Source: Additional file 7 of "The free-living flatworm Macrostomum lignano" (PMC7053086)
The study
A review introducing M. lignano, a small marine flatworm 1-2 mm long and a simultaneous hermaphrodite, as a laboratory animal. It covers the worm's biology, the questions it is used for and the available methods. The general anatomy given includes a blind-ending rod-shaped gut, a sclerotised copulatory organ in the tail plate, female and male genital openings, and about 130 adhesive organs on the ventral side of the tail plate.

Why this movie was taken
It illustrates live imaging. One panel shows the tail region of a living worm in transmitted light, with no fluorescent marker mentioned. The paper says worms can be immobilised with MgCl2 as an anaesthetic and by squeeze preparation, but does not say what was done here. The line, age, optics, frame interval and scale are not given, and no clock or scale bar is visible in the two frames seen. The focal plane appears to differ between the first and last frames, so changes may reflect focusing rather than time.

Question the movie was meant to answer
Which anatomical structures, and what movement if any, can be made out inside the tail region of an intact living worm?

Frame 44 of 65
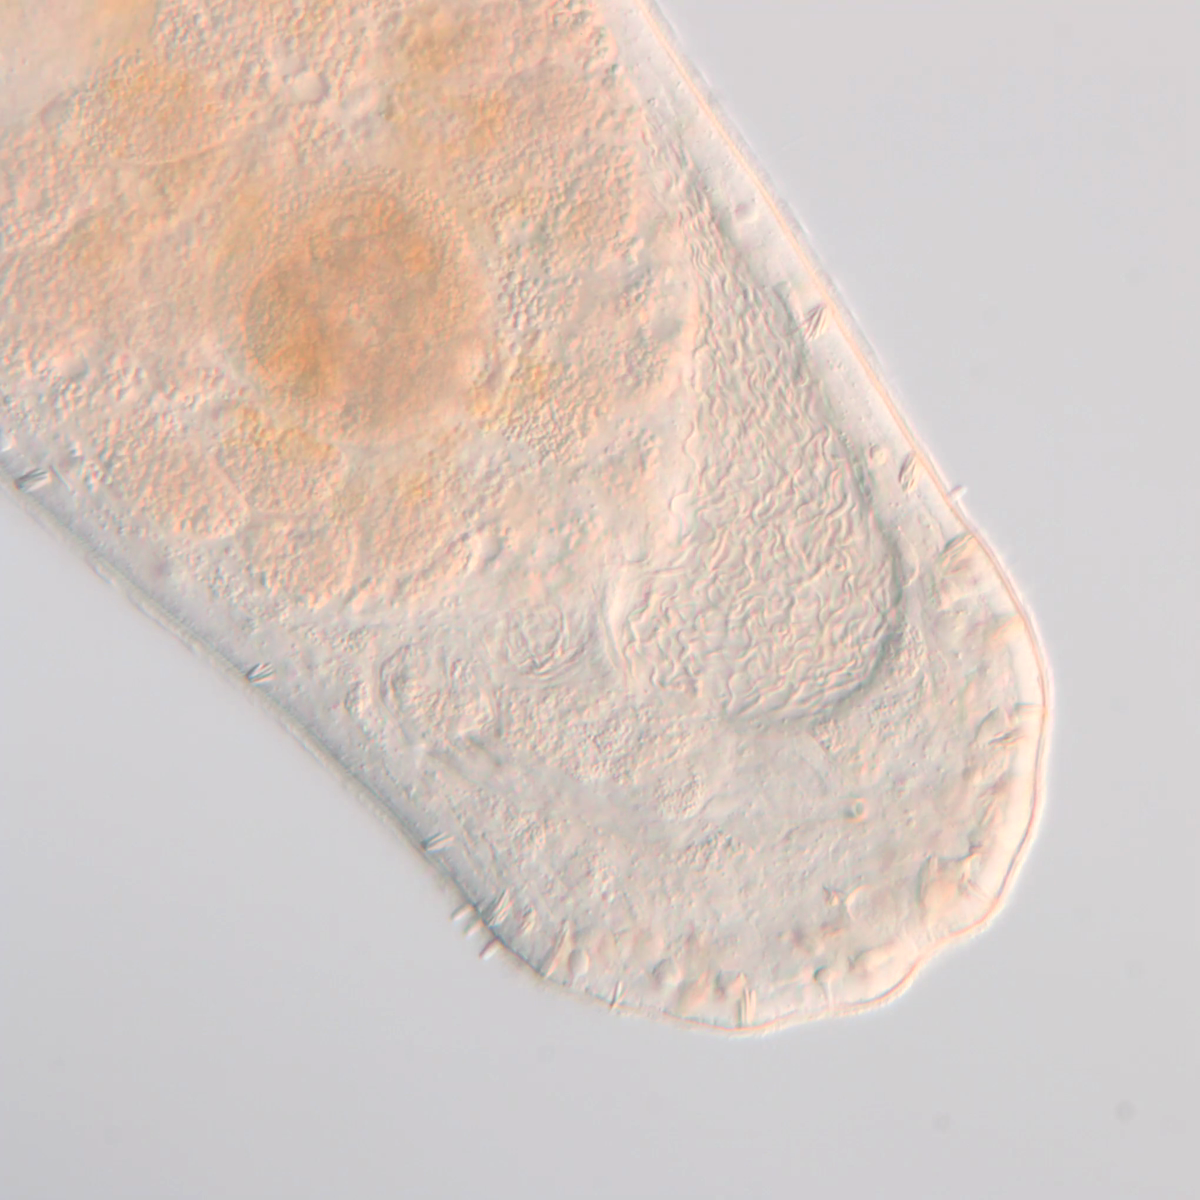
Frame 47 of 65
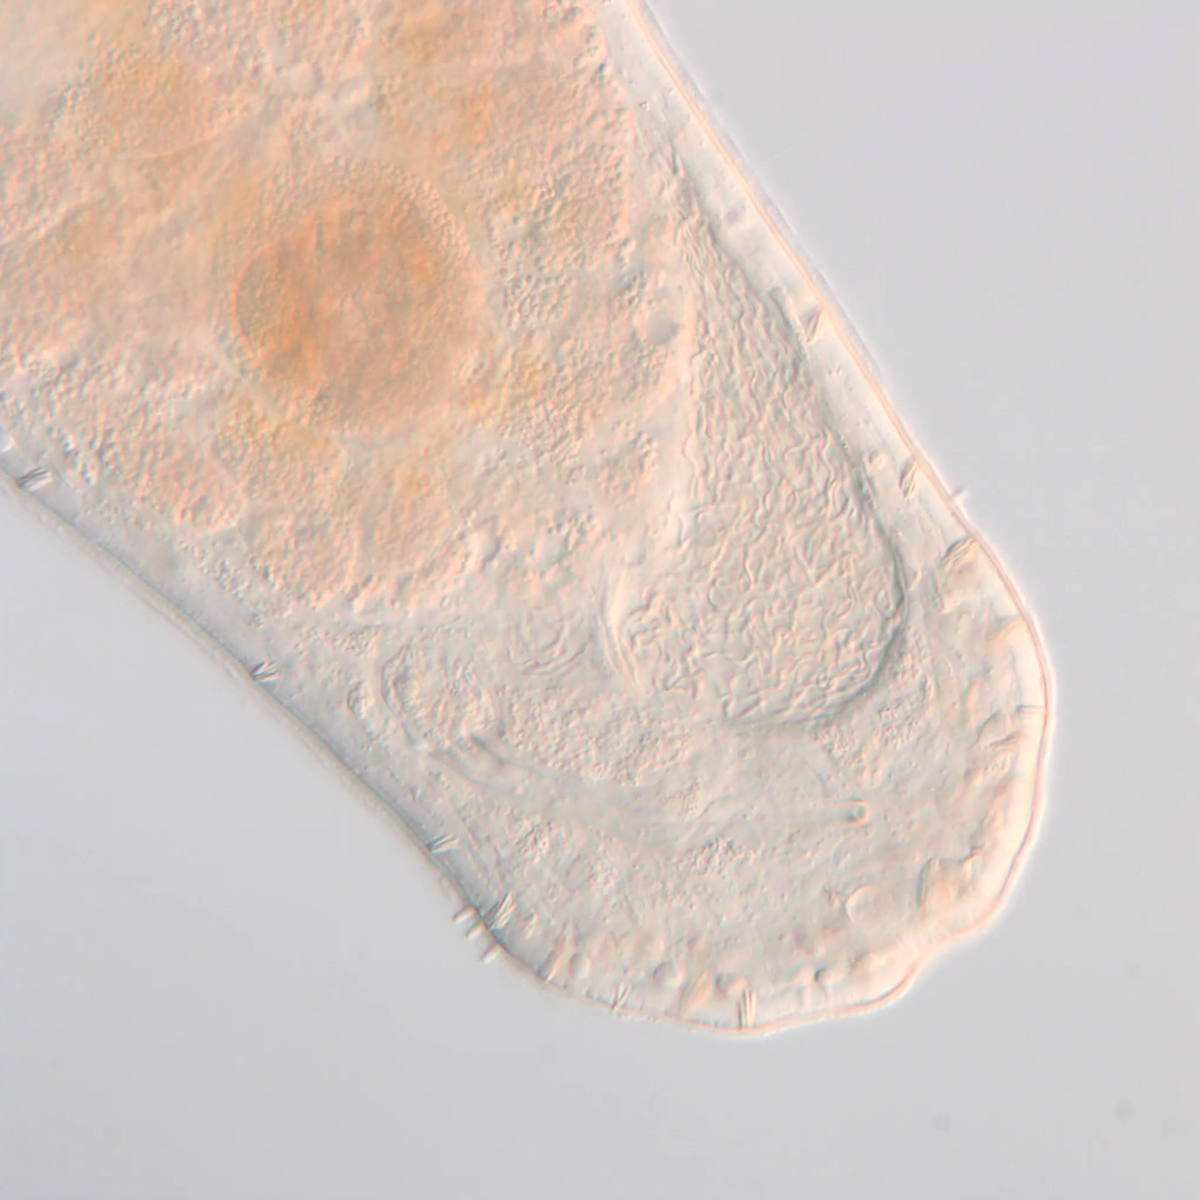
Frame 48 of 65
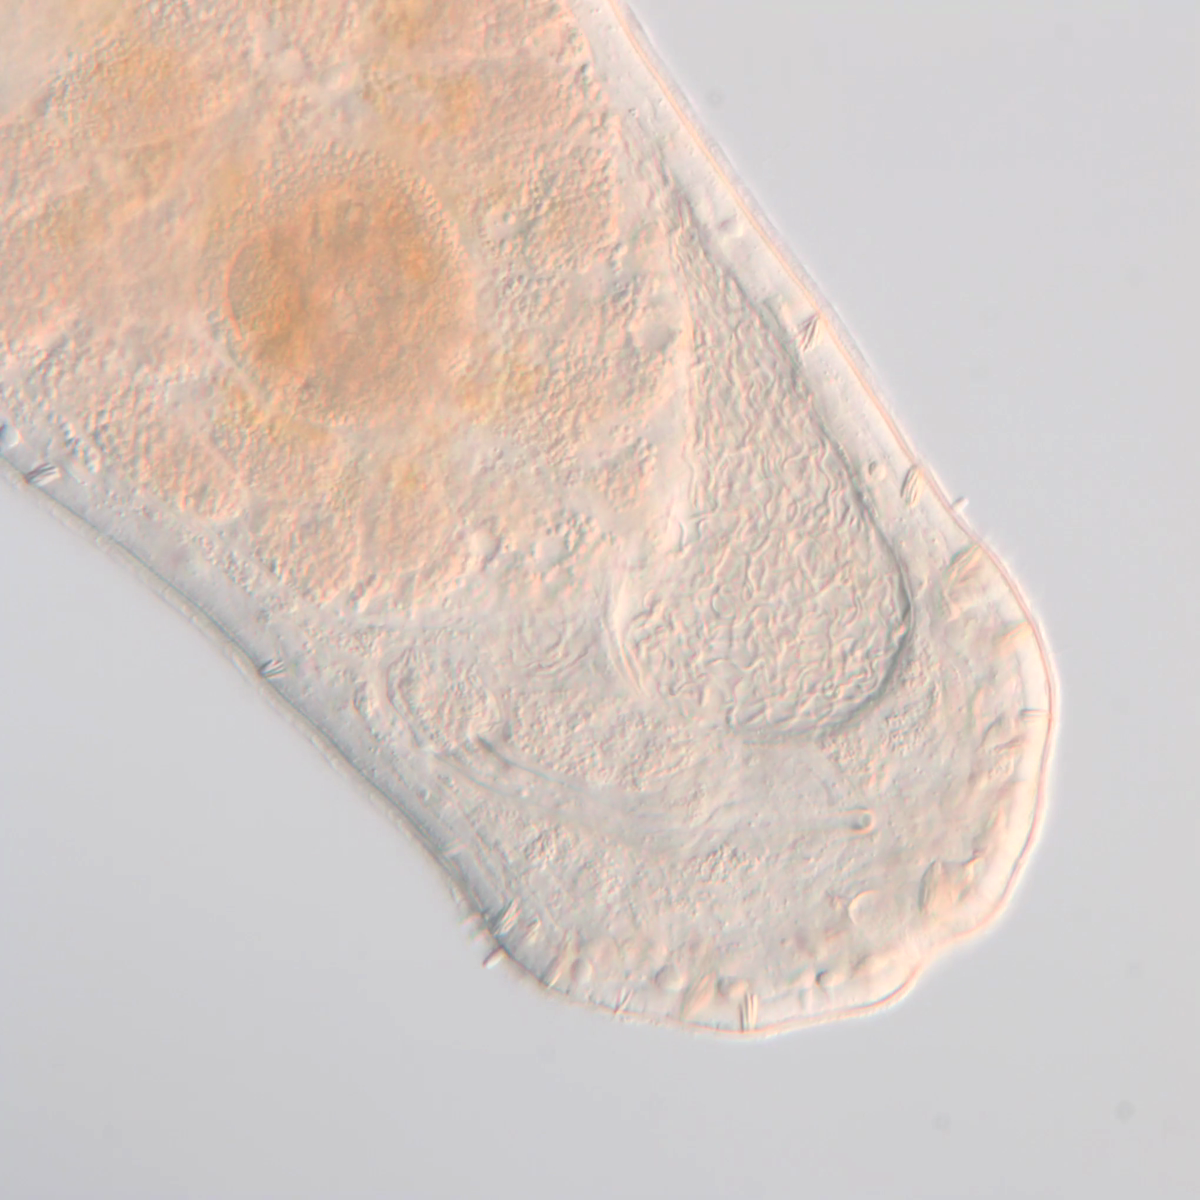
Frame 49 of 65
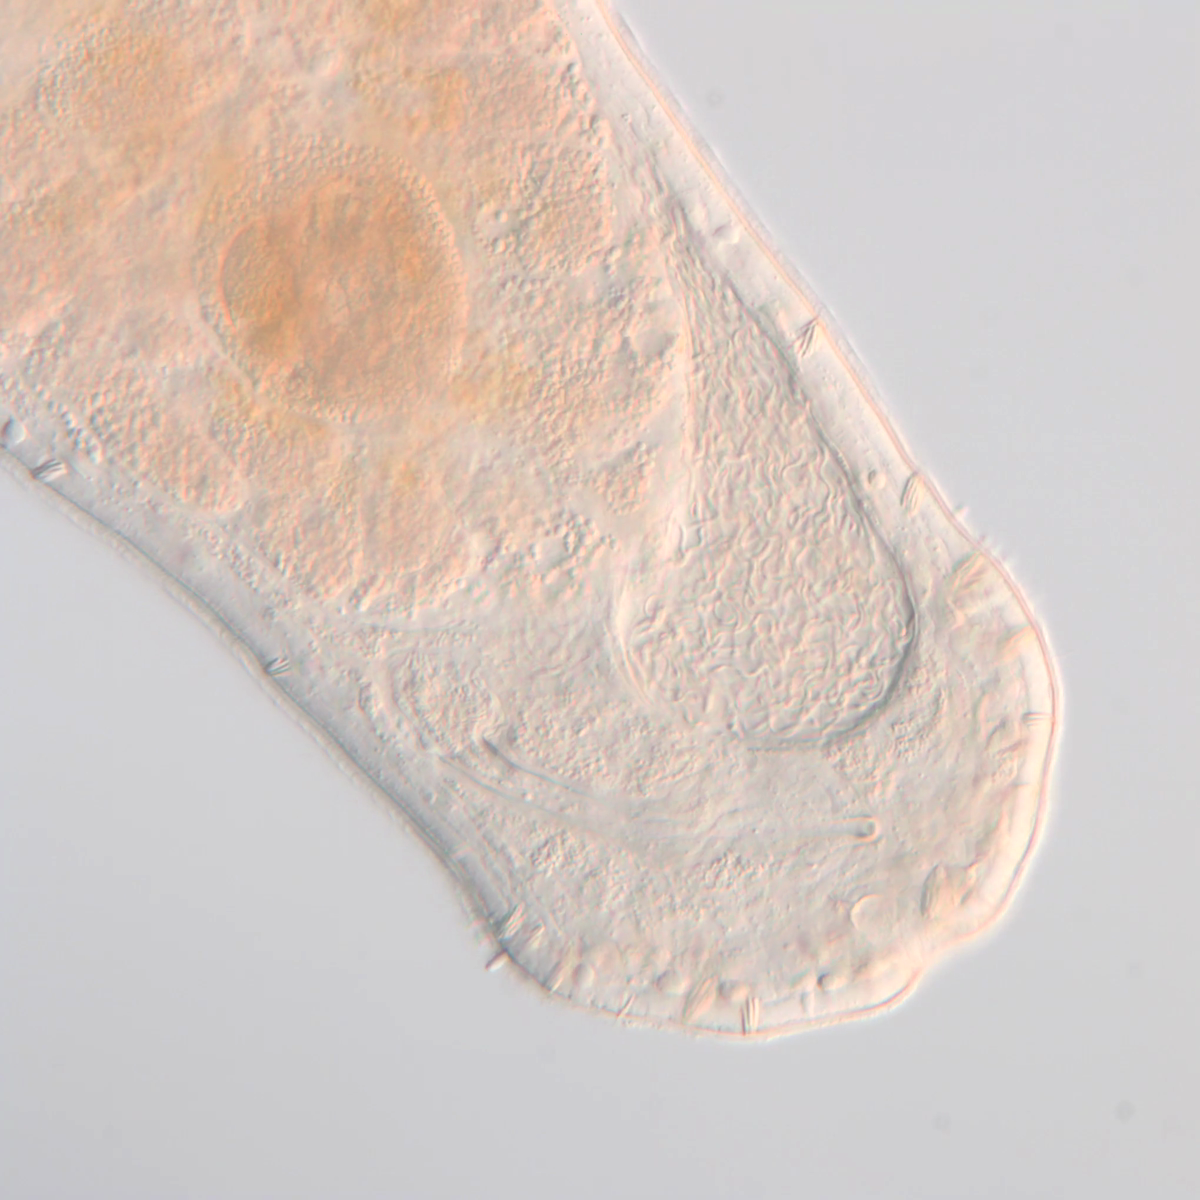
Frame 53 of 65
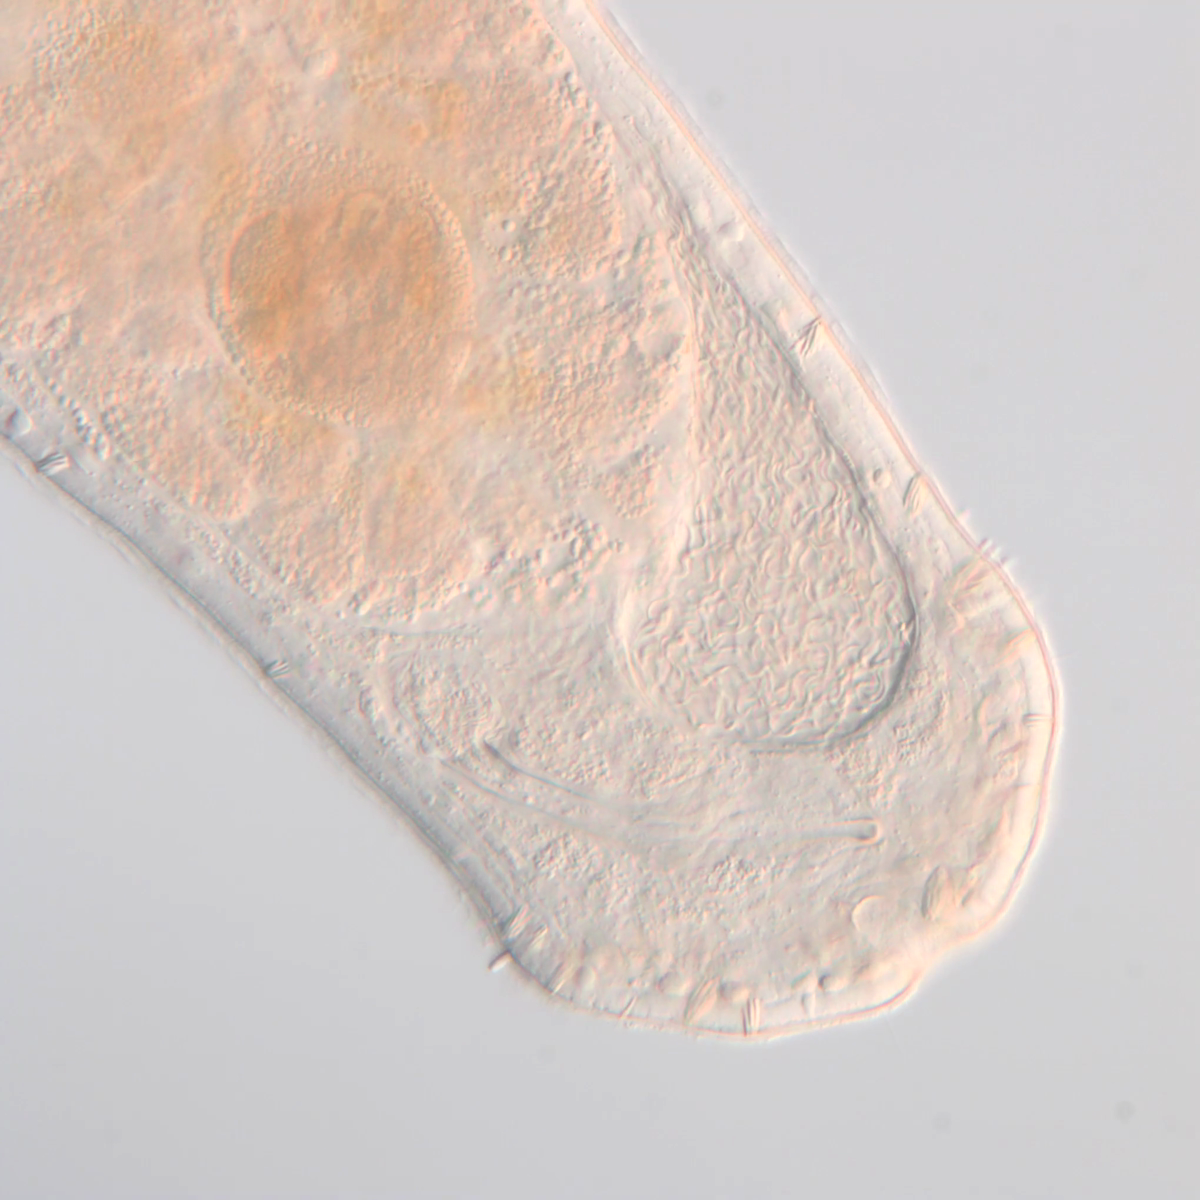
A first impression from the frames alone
Rotating mass has a beaded, co-rotating coat around a pigmented core. Seen: a paler layer of similar-sized beads within a smooth outer outline surrounds the core, is nearly complete by frames 49-55, and turns with it. The core sits off-centre, so the pale layer looks wider on one side. Known: a ripe flatworm egg can carry peripheral shell granules and resemble this in a still. Inference: this may be a bolus wrapped in mucus, vesicles or shed gut cells. Less likely options are an oocyte turning in a ciliated cavity, or a swallowed or symbiotic organism that spins itself. Loose food would not obviously make so orderly a coat, so the identity of the mass is the least settled point in the movie.

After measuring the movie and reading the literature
Spinning gut food carries a turning beaded coat
In one living flatworm, the brown lump that the authors call rotating food in the gut turns as a nearly solid body at about 4 degrees per frame, and the pale beaded layer at its edge turned with it in the sectors that could be tested.

Limits first: this is one mass in one worm. What the beads are, what drives the turning, and whether it recurs could not be tested. None of the five other movies opened resolves gut contents.

What is seen: the brown round mass in the hind region turns, with a pale layer of similar-sized beads inside a smooth outer line, clearest in frames 49-57. It becomes visible as the focal plane moves, so its onset is a focus effect. A full ring is not shown.

After body drift is removed, the core turns clockwise on screen at about 4 degrees per frame from frame 18 to 64; the last pair doubles this, probably a dropped frame. Real-time speed is unknown. Angular speed is nearly constant from the centre towards the beads and falls to about zero outside.

The deciding test used small edge patches, 30 in all, over 195 of 360 degrees. Twenty-one advance by about 4, 8 and 12 degrees over one, two and three frames, some of them core edge rather than beads. One is marginal, one mixed and seven are static; those seven lie, by eye, outside the mass where its outline is closer to the centre. Fixed gut granules or a strobe effect would not give the three-lag advance.

Some measurements speak for caution. In the outermost ring, static and rotating scores are almost equal, and the coat loses its pattern sooner than the core. Between 16 and 42% of shell patches fit neither class. So sliding, rearrangement or wall texture may be mixed in, and rigid attachment of the whole coat is not shown.

What is the mass? The reader called this unsettled, but the legend names 'some rotating food particles inside of the lumen of the gut', and Fig. 2b labels brown clumps there as eaten diatoms. The patchy interior fits food better than an egg, although the laid egg in Additional file 3 also has a granular rim. A self-spinning organism has no support.

Untested: the beads could be mucus-bound granules, vesicles, shed cell fragments or simply the outer food layer. Cilia are the obvious motor, but none were resolved.

The nearest opened paper is the source itself, which reports the rotation. What is left as new is the co-rotating beaded layer and its measured motion. The mollusc style is the nearest analogue. Older histology was out of reach, so not finding the coat in print is weak evidence. It is a small, real detail of modest interest.

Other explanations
1. Fixed gut-wall granules or ciliary bases around a turning core: ~6%. For: static gut granules of similar look lie nearby; fixed texture begins at r ~118-126 at lower left and left; the 125-140 px ring scores static and rotating almost equally. Against: 21 of 30 patches advance 4, 8, 12 deg at lags 1, 2, 3. 2. Stroboscopic illusion from a regular bead row: ~1%; against: steady advance over three lags with low zero-shift match. 3. Focus or whole-worm drift: excluded as the cause of rotation (background subtracted, neighbouring tissue ~0), but focus does decide when the coat becomes visible. 4. Oocyte or egg with peripheral granules turning in a ciliated cavity: ~3%. For: the laid egg in file 3 also has a granular rim. Against: authors' identification, patchy brown interior with inclusions, no nucleus or eggshell seen. 5. Swallowed or symbiotic organism spinning itself: ~2%. For: coherent steady rotation. Against: no organised anatomy or surface cilia seen. 6. Beads are only the outer layer of food debris: ~45% as the identity of the beads; compatible with the main explanation and untested.

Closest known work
Nearest opened paper: PMC7053086, the source, same movie; it reports rotating food in the gut lumen. Left as new: only that the beaded outer layer turns with the food, and the measured near-uniform speed. PMC13682894 (opened): mollusc crystalline style, a rotating gelatinous rod in the gut, with the bivalve protostyle mentioned; same in being a cohesive body turning in a gut, different animal and a secreted structure. PMC6109156 (abstract only): membranes wrapping gut contents in basal chordates; no rotation in the abstract. PMC4344609 (opened): dye staining of M. lignano gut regions; nothing on a bolus coat. PMC12732829 (opened): gut gene knockdowns in M. lignano; no hits for cilia, lumen, gland cell or phagocyte. PMC9848920 and PMC10478486 (opened): Macrostomum descriptions; no rotating gut contents in the passages returned. PMC3379954 (opened): flatworm egg development, background for the egg rival. Older gut histology was not reachable.

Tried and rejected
Strobe aliasing from a periodic bead row (rejected by lags 1-3). Static wall granules as the whole coat (rejected inside the outline; fixed texture is real at and beyond it). Drift or focus (background subtracted). Speed doubling at the end as real acceleration (one pair, probably a dropped frame). Full-circle rings and the r 118-124 kymograph mixed coat and wall; replaced by sectors. Inconclusive: pigment-centroid test of the thick side; radial bead autocorrelation, no clear spacing. Cannot be run here: bead composition, cilia, repeat in a second worm.

